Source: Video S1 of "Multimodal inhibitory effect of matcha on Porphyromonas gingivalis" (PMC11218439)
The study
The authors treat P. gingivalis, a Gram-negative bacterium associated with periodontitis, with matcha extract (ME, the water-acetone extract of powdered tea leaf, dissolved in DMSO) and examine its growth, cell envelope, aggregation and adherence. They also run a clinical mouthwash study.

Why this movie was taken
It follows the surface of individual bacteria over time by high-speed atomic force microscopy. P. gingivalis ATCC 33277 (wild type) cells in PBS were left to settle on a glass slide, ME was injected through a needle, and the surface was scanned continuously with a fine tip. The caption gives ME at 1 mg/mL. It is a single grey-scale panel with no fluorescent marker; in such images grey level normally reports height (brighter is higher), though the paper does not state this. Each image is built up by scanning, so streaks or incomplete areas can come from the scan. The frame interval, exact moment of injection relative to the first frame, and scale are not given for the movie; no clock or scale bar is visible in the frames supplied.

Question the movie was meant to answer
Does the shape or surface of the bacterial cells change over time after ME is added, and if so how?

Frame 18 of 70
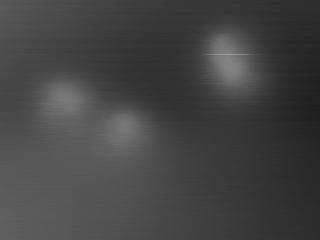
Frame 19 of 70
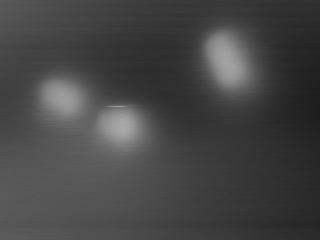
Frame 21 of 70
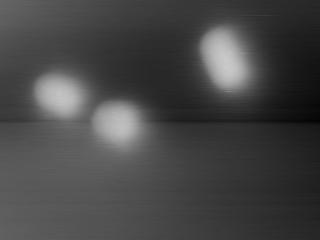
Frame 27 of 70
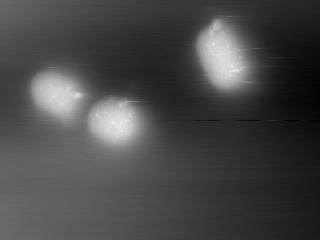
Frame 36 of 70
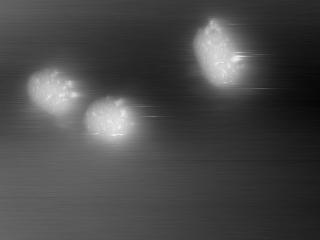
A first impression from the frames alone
Grain and apparent height rise together, as expected if a soft surface layer is being stiffened ('tanned'). Seen: edges sharpen, fixed grain appears and all bodies read higher over the same scans. Known: a soft, mobile polymer layer is compressed and blurred by an AFM tip, and polyphenols can cross-link proteins. Inference: catechins may immobilise the fimbria, polysaccharide and protease layer, so the tip indents less and resolves structures that were already there. That would be rigidification rather than new blebs, a reading the notes do not develop. A global tracking or grey-scale change could also raise all three cells.

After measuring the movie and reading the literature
Tea-treated bacteria roughen; the brightening is not stiffening
After matcha extract is added, lasting bumps appear on all three gum-disease bacteria in this movie, but the brightening that comes with them reverses within two minutes while the bumps stay, so it is not good evidence that a soft coat has been hardened.

No force map, calibrated height, fixative control or control movie is available, so stiffness itself is untested. What the movie can show is whether the two supposed signs of hardening, sharper grain and greater height, belong together. In three of three cells they do not.

All three cells are smooth at first. From frame 23 a fine relief appears, strengthens over about three minutes and then stays. Its amplitude rises from roughly 0.5-0.9 (M noisier) to 2.2-6.6 grey units. Late frames match each other well in two cells and moderately in the third.

All three also brighten between frames 22 and 32, by 26-35%. By frame 44 all three are back below most untreated frames, yet their relief is stronger than at the peak. Grey and grain correlate at +0.67 to +0.84 in frames 22-34 and at -0.53 to -0.83 in frames 34-45. Grey jumps within single scans and dipped strongly before any grain. Drift in tip engagement is the simplest cause, but that is inferred, and some late change may be scaling because it follows the background tilt.

Spot timing favours new bumps over a single unmasking. With frames aligned on body shape alone, 8 of 14 measurable spots had risen by frame 28 and 6 of 14 only at frames 31-55. The spread is clear in two cells and marginal in the third. Whether the bumps are membrane blebs or deposited tannin-protein particles is untested. Two DMSO-treated cells in Fig 1C stay smooth for ten minutes.

Several results keep unmasking alive. Simulated blur can account for the smooth start in two of three cells; in the third it predicts too wide an edge. Averaged untreated frames hold no cell-specific trace of the late pattern, but a blurred or mobile layer would leave none. Vehicle-treated cells look granular by electron microscopy even without fimbriae. The first faint grain comes on in all cells within one or two scans, just after scan bands, so a tip change may contribute.

The paper already reports the bumps as nano-particles growing from 20-30 to about 50 nm, and a stiffer membrane by laurdan, which reports lipid order rather than the mechanics of a fimbria or protease layer. The same group described similar bleb growth with curry leaf. What is left as new is small: in this movie of three cells, grey level should not be read as stiffness.

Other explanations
RIGIDIFICATION / UNMASKING (the finding's reading), about 0.13 as main cause. For: a blur of about 3 px turns late L grain into the pre value (0.81 v 0.76) with an acceptable edge (12.8 v 12.6 px), and about 2.3 px works for M, so in 2 of 3 cells lower resolution alone could hide the grain. Vehicle cells look finely granular in FE-SEM, and laurdan shows a more ordered membrane. Against: in 1 of 3 cells (R) the needed blur predicts about 13.5 px against 12.2 +/- 0.3 seen; 6 of 14 spots appear only at frames 31-55; the grey rise is not kept in any cell. Pre-exposure averages carry no trace specific to their own cell (own 0.30-0.50, other cells 0.25-0.59; a 5% spike-in reaches 0.57-0.78). That excludes only weak but sharp copies: after a 3 px blur the predicted signal falls near noise, and a mobile layer need leave none.

TIP CHANGE, about 0.12 as main cause; may contribute to the frame 23 onset. Against: later staggered spots and a different pattern on each cell.

DEPOSITED EXTRACT / TANNIN-PROTEIN PARTICLES, about 0.35 within the protrusion class. For: particles on glass late in Video S2. In the main movie none were found on glass, but the test finds only particles of about 4 grey units or more, so fainter ones would be missed; glass noise rose 0.4 to 0.65.

GLOBAL GREY RESCALING: not the cause in frames 24-32 (tilt fell); cannot be excluded at frames 20-24 and 61. Late grey does follow tilt (r 0.69-0.79, frames 40-70), so part of the late change may be scaling.

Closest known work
Nearest opened: PMC11218439 (source), same cells and movie; bumps reported as nano-particles and membrane order by laurdan. Left over: only the grey reversal and its separation from grain, a technical caution.
PMC8538566 (opened, passages): same group and instrument, curry leaf extract; blebs by 7 min, growing in number and size to 28 min. Same kind of change, different agent.
PMC9161081 (opened, passages): fennel extract, HS-AFM and SEM on the same strain; vesicle-like particles and chains.
PMC3496731 (opened, passages): EGCG on E. coli, AFM in air; roughness 1.3 to 14.9 nm at 250 mg/L, 4 h, read as grooves. Same compound class; dried cells.
PMC9587031 (abstract only, not opened): polymyxin orders LPS and solidifies the membrane; different agent.
Propolis paper (ref 25): known only through the source's citation.

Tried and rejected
Display rescaling as sole cause: tilt fell while cells rose in frames 24-32. Late pattern in averaged pre-exposure frames: no own-cell excess, with spike-in control, but limited by the blurred prediction. A first flip-null version gave a weak hint in M that the cross-cell null removed. Spot timing aligned on the grain itself could favour stagger through misalignment, so it was redone on body shape with M added: stagger kept in L and R, marginal in M. Glass deposits: no persistence before or after; spike-in control shows a floor of about 4 grey units. Video S2 as a dose control: label and scale inconsistent. A check gave no output and was redone as a check. Literature searches for polyphenol stiffening of bacteria by AFM found no direct match.

